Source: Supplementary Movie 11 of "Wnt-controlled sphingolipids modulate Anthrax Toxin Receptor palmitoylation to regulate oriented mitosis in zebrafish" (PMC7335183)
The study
The authors film living zebrafish embryos during gastrulation and test whether membrane lipids (sphingolipids) and the attachment of palmitate to proteins play a part in how dividing epiblast cells are oriented.

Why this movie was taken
It is one of a set comparing divisions between treatments. The embryo carries H2A.F/Z:GFP, which labels chromatin (white here), so nuclei and separating chromosomes are visible. It was injected with a morpholino against sptlc1, which encodes an essential subunit of the first enzyme of sphingolipid synthesis, then incubated from blastula stage for 4 h in 100 µM palmostatin B, an inhibitor of the enzymes that remove palmitate from proteins. Single panel: dorsal epiblast cells, confocal, 20x objective, animal pole up, so the animal-vegetal axis is vertical. White arrows were added by the authors to mark division axes. According to the methods, stacks for this type of recording were taken every 2 min at room temperature, starting around shield stage; no clock or scale bar is seen in the frames checked.

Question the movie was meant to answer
How are divisions oriented relative to the animal-vegetal axis in an embryo given this combined treatment?

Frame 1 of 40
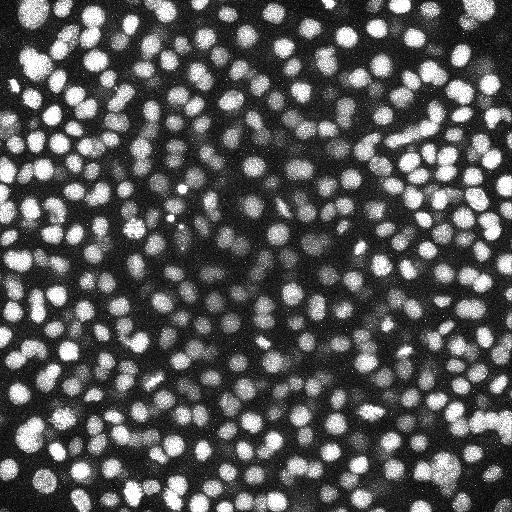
The dorsal epiblast is the embryo's outer deep-cell sheet, which gives rise to ectoderm, including neural tissue, and keeps dividing while gastrulation narrows and lengthens the axis. In other work on normal embryos, its spindles tend to align with the animal-vegetal axis during early gastrulation under Wnt/planar polarity control, though whether this drives extension is disputed (PMC5319674). Alignment has also been tied to a cortical cap containing an anthrax toxin receptor and actin, which helps anchor the spindle. Here sphingolipid synthesis is reduced, while palmostatin B should keep proteins palmitoylated for longer. The combination asks whether retained palmitate can substitute for the missing lipids in orienting division.

At this moment the sheet is proliferating asynchronously. H2A.F/Z:GFP shows most cells in interphase, with rounded nuclei and diffuse chromatin, while scattered cells carry compact, bright bars that are probably metaphase plates seen edge-on. Coarse, irregular figures elsewhere are cells condensing toward mitosis or already well into it. On the right, two pairs of small compact masses, each about a cell diameter apart, are probably sister chromatin sets that have just finished separating, one pair about 10° and the other about 35° from the axis. The treated cells therefore can enter and complete chromosome separation. The few large nuclei probably belong to the overlying enveloping layer, and the tiny, intense dots could be dying-cell fragments. Axes of the cells still holding plates remain undecided, because a plate can rotate before its chromatids separate.

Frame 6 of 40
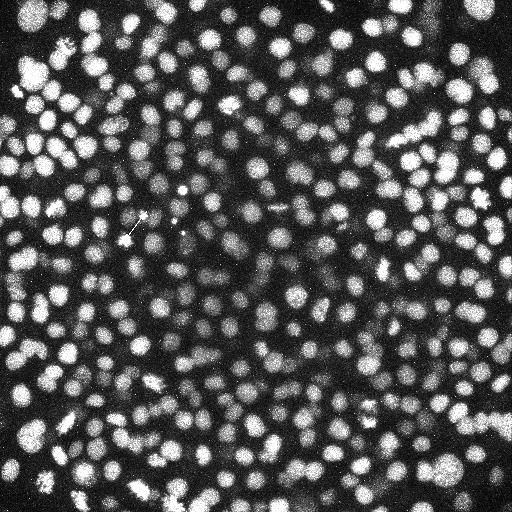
The sheet is now committing to division axes. One cell with coarse, rounded chromatin split it into two masses within a single frame, then drew them apart over the next few. Its separation axis, marked by the authors, lies about 35° from the animal-vegetal axis. Sister chromatids therefore separate quickly under this treatment, and that coarse figure was already in late mitosis rather than just condensing. A second cell, nearer the vegetal side, has gone from a transverse plate to two stacked bars, an early anaphase close to the animal-vegetal axis.

Elsewhere a plate near the centre turned from steeply oblique to transverse, pointing its spindle toward the animal-vegetal axis. Spindle rotation thus still occurs, probably through cortical dynein pulling on astral microtubules, while another cell's plate now lies lengthwise and would predict a transverse division. Several nuclei have condensed from smooth to clumped chromatin, so new cells keep entering mitosis. One oblique and one aligned division cannot yet show whether orientation is biased.

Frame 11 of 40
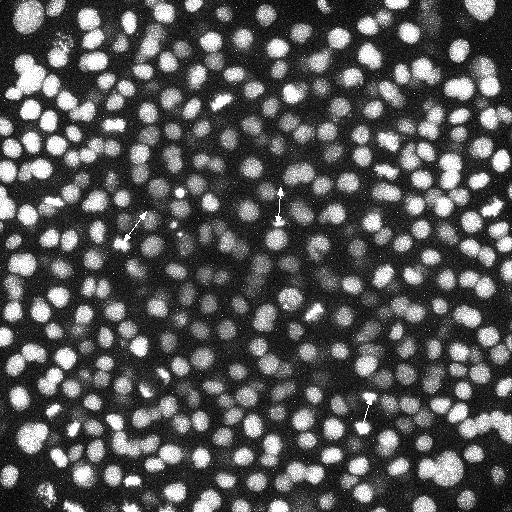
The sheet is passing a wave of cells through anaphase, and their division axes are mixed. The central cell with the transverse plate is now marked as dividing almost along the animal-vegetal axis, though only its vegetal chromatid mass is clear, and the stacked-bar cell has pulled its chromatids apart about 15° from that axis. A third cell near the vegetal edge also splits nearly lengthwise, though its plate had been oblique, but two neighbouring cells on the vegetal side separate at roughly 45-50°. These last three have no arrows yet. Several of these figures broaden for about one frame, as the paired sister plates begin to part, just before two masses are visible.

Other cells show spindles still moving before anaphase. One plate toward the animal pole swings from steep to shallow. Another cell's bar of condensed chromosomes opens into a broad, spiky rosette without splitting; its chromosomes may still be congressing, or its spindle may be tipping into the sheet's depth, and chromatin alone cannot separate these. The lengthwise plate on the right flank leans toward oblique and broadens, so its division axis is still open.

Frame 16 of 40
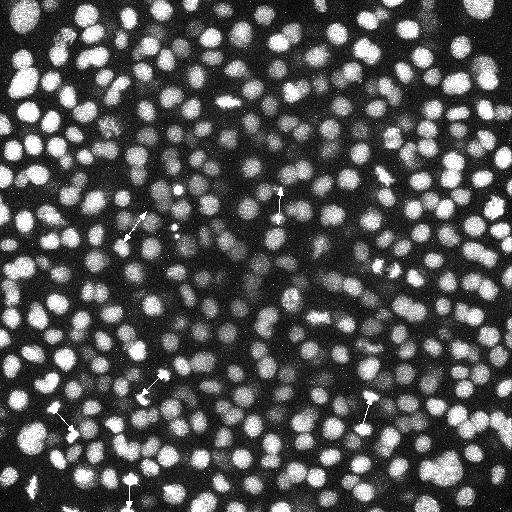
The sheet now produces its first near-transverse division, which widens the spread of axes. The right-flank cell, whose plate had stood almost lengthwise, broadened and then split within about a frame into chromatid masses about 70-75° from the animal-vegetal axis, close to what its lengthwise plate predicted. It has no arrow yet. The authors' six marked divisions fall into three within about 15° and three at roughly 40-45°.

Metaphase spindles, by contrast, stay mobile for many frames. One plate toward the animal pole swings steep, then settles transverse; its neighbour to the right turns steeper. The plate below centre holds transverse, which would favour an aligned division. At least two cells turn their plates from edge-on to broad or ring-like. As the right-flank cell shows, a broad figure can simply be anaphase beginning, with sister plates side by side; at the animal-right edge it lasts several frames without splitting, which fits a spindle tipped into the sheet's depth better. Spindles are therefore still being turned, probably by cortical pulling, but whether they are poorly anchored cannot be read from chromatin. Too few divisions, and no control here, prevent a verdict on the treatment.

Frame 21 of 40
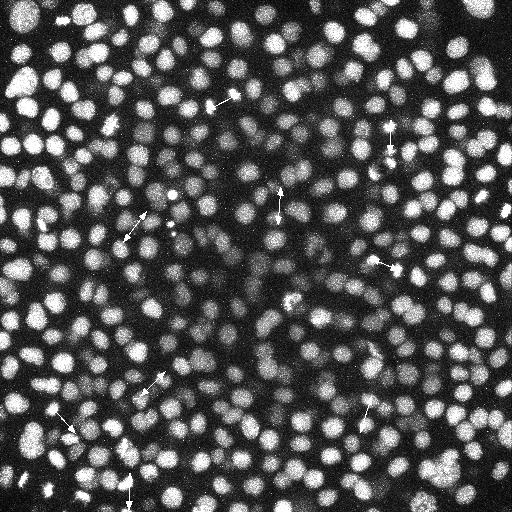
The sheet's division axes now spread widely, and some keep turning after the sister chromatids have parted. The animal-side cell whose plate had settled transverse opened broad for one frame, entered anaphase about 47° from animal-vegetal, and turned on to about 63°. The animal-right edge cell turns further: its sister masses first part about 25° from the axis and swing to about 60° over three frames. A right-hand cell with ring-like chromatin moves the other way, from about 20° to almost exactly along the axis. So the axis is not fixed at anaphase onset. In mouse epidermis, oblique anaphases are also reoriented after onset (PMC6959978); whether this sheet does so by a similar route is unknown.

The right-flank division is now marked, at 60-70°. Unmarked anaphases add to both ends of the spread: the animal-right edge cell and a right-hand neighbour lie at about 55-60°, while a cell in the animal-left corner separates about 15° from the axis. A vegetal-left cell with a lengthwise plate divides at about 65°, as its plate predicted. Of nine marked divisions, four lie within about 15°, three at 40-45° and two at 60-70°.

Chromosome segregation remains efficient, and chromatin in earlier daughters is rounding up again. Mitosis therefore runs while orientation appears loose; without a control, the cause remains a guess.

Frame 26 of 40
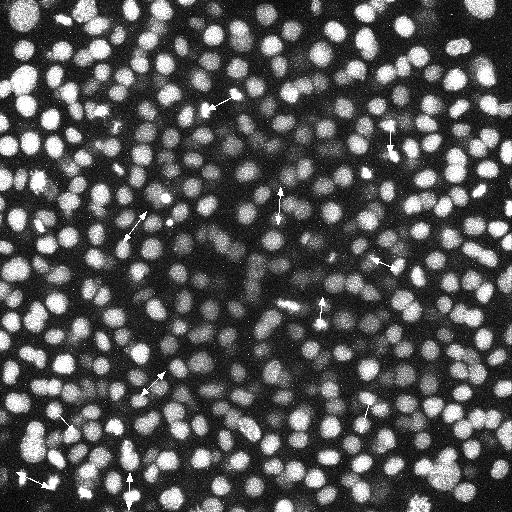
The sheet keeps dividing along mixed axes, and chromatin seen broad or ring-like repeatedly turns out to be a cell about to divide within the sheet. On the animal-left side, a steeply tilted plate opens into a ring for two frames, then its chromatids separate within one frame, first at about 30° and by the next at about 45°, still unmarked. The cell below centre that showed a rosette at frame 21 now holds a nearly transverse plate. Its nucleus had only recently condensed, so the rosette was probably prometaphase, and the change is chromosomes congressing onto a spindle now lying in the sheet's plane, about 15° from animal-vegetal.

Beside that plate, another cell also opens broad for one frame and then divides about 5° from the axis, while a dimmer, probably deeper cell above it separates at about 55°. The vegetal-left division is now marked, at nearer 65°. Of eleven marked divisions, five lie within about 15°, three at 40-45° and three at 60-70°. Aligned divisions are the largest group but not a majority, and without a control neither rescue nor loss of orientation can be claimed.

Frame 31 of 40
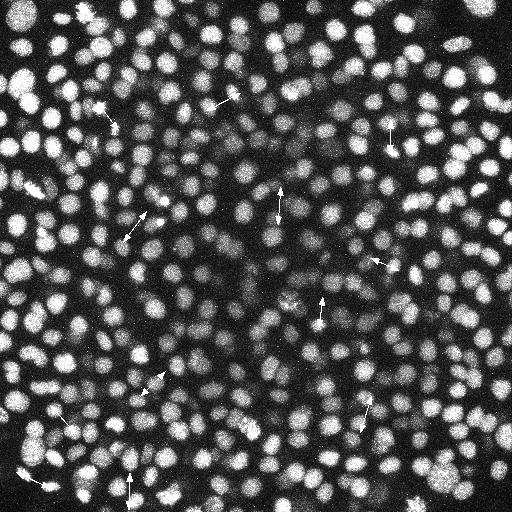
The sheet's spindles keep turning while few new anaphases begin. On the animal-left flank, one cell holds its plate steep for several frames, then swings it by about 35° in one frame, moving its predicted division axis from near-transverse to about 40° from animal-vegetal. So sudden a turn suggests unequal cortical pulling on astral microtubules, probably by dynein, rather than slow drift.

The plate below centre rocks, returns to transverse, broadens, then opens into a round, speckled figure. Other cells in this sheet opened in just this way one or two frames before their chromatids separated, so this is more probably anaphase beginning than a spindle lost from the sheet's plane. Its plate, last seen edge-on, predicts an axis within about 15° of animal-vegetal.

The animal-left division is now marked, at about 40°. Of twelve marked divisions, five lie within about 15°, four at 40-45° and three at 60-70°. Toward the vegetal side, a coarse nucleus compacts into a bright, changing figure, and other nuclei condense, so mitotic entry continues under both treatments.

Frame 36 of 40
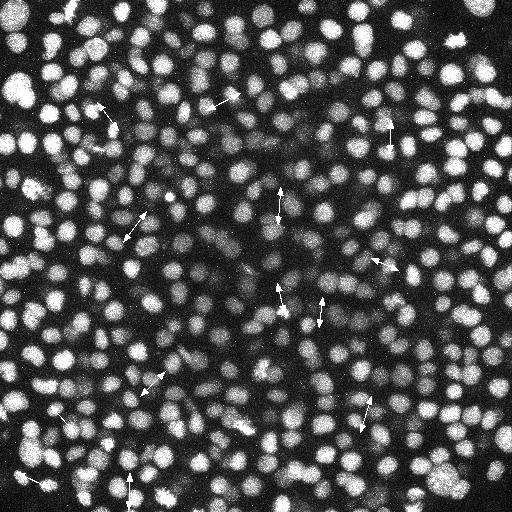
The sheet's one newly marked division comes out aligned. The cell below centre entered anaphase by the next frame, with sister chromatids separating about 10-15° from the animal-vegetal axis, as its last edge-on plate predicted. Its opening into a round figure was therefore the start of separation. From its condensing as a spiky figure to this split, the cell took roughly 14 frames, much like the others that can be followed, so its mitosis was not unusually long. Of thirteen marked divisions, six now lie within about 15°, four at 40-45° and three at 60-70°. A cell at the vegetal edge has just begun anaphase close to the axis and is still unmarked.

Other spindles remain mobile. The animal-left flank plate stays oblique for several frames, then opens into a broad figure, so it may be about to divide. A dimmer neighbour's plate swings from steep to nearly transverse in about one frame, again suggesting uneven cortical pulling.

Two late-entering cells differ in pace. At the animal-right edge, coarse chromatin compacts into a bar within about two frames; the vegetal cell, already condensed, takes several frames of shifting, clumped figures before forming a plate. Two bright compact bodies on the left are probably dying-cell chromatin; the smaller drifts vegetally and slips out of view.

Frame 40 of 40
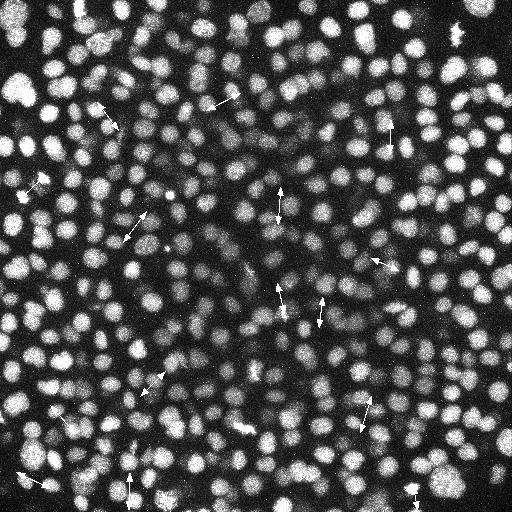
The sheet ends the sequence still dividing along mixed axes. The animal-left flank cell, whose chromatin had opened into a broad figure, entered anaphase in the next frame. Its sister masses first parted at about 30°, as its plate predicted, then turned to about 45° from animal-vegetal over two frames; the broad figure was anaphase onset, and the axis was still moving after it. The vegetal-edge cell that had begun to split is now marked, about 5° from the axis.

Other spindles remain unsettled. The animal-right plate swung from near-transverse to lengthwise, while a broad figure on the right, condensed only recently, congressed into a transverse plate. A cell below centre condensed into a lengthwise plate, which predicts a transverse division but does not decide it. The small dying-cell body on the left has come back into view further toward the vegetal side, so such debris persists and is carried among living cells.

Of fifteen marked divisions, seven lie within about 15°, five at 40-47° and three at 60-65°. The distribution leans toward the axis, so some orienting cue may persist, but whether palmostatin B restored it needs the morpholino-only and control embryos.

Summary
The dorsal epiblast proliferates asynchronously, and each dividing cell must position its spindle, probably by cortical dynein pulling on astral microtubules. In other work on normal embryos, Wnt/planar polarity (PMC5319674) and a cortical anthrax toxin receptor-actin cap align this process with the animal-vegetal axis. Here H2A.F/Z:GFP shows chromosome condensation, congression and rapid chromatid separation under the combined treatment. If each frame is one 2-min stack, the sequence lasts about 78 min.

At frame 1 some cells held metaphase plates and others had probably just separated their chromatids. By frame 11 (about 20 min), divisions were both aligned and oblique, and by frame 21 (about 40 min) marked axes ranged from near 0° to 63°. Plates kept rocking and swinging throughout. Chromatin commonly opened into a broad or ring-like figure one or two frames before the sisters parted, so this is usually anaphase onset rather than a spindle lost from the sheet's plane; the cell below centre did so before dividing at frame 32 (about 62 min), and the animal-left flank cell just after frame 36. Chromatin in earlier daughters re-rounded. By frame 40, seven of fifteen marked divisions lay within about 15°, five at 40-47° and three at 60-65°.

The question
Division orientation is mixed, with a modest lean toward the animal-vegetal axis. The marked axes average roughly 30°, against 45° expected if random in the plane; seven fall within 30°, where chance predicts five. Frames 11, 21 and 31 show the spread building, and frame 40 shows all fifteen arrows. Four further divisions with both sister sets traceable never received arrows, at about 14°, 53°, 55° and 62°. With them the average is 33° and eight of nineteen fall within 30°, so the lean is weaker but still there.

The movie therefore answers the descriptive question partly: one embryo, few divisions, projected angles. Four companion recordings (Supplementary Movies 7-10) include two whose measurable arrows cluster near the axis, averaging about 20°, and two that spread, averaging about 45-50°; this embryo falls between. Their treatments cannot be identified from what is available here, so this does not show whether palmostatin B compensates for sptlc1 loss. That needs labelled morpholino-only, inhibitor-only and control embryos.

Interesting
Division axes keep turning after chromatids separate. The animal-right edge cell's sister masses swung from about 25° to 60° (frames 18-21), the animal-side cell's from 47° to 63° (frames 19-21) and the flank cell's from 29° to 46° (frames 38-40), whereas one right-hand cell moved from 22° to 1° (frames 17-18). In mouse epidermis, oblique anaphases are also reoriented, mostly in telophase (PMC6959978). Confidence is moderate for the turning, because tilt in depth could alter projected angles, and low for the cause. Test by imaging spindle poles and the receptor-actin cap in three dimensions through anaphase, with and without treatment.

Mitosis has a fairly constant length. Most cells followed from spiky, condensed chromosomes to separation took about 13-14 frames (roughly 26-28 min), including those that divided obliquely and those that divided along the axis; one right-flank cell took about eight. Poor alignment is thus not obviously tied to a prolonged or hurried mitosis. Confidence is moderate, as onset was judged by eye. Test by comparing mitotic timing and final angle across treatments.

Oblique marked divisions are concentrated on one lateral side: seven of eight in the left half exceed 30°, against one of seven in the right half (frame 40). Adding the unmarked divisions makes this seven of nine against four of ten, compatible with chance, so it may largely reflect which divisions were marked. Confidence is low. Test with every division scored in more embryos, measuring angles against local meridians.

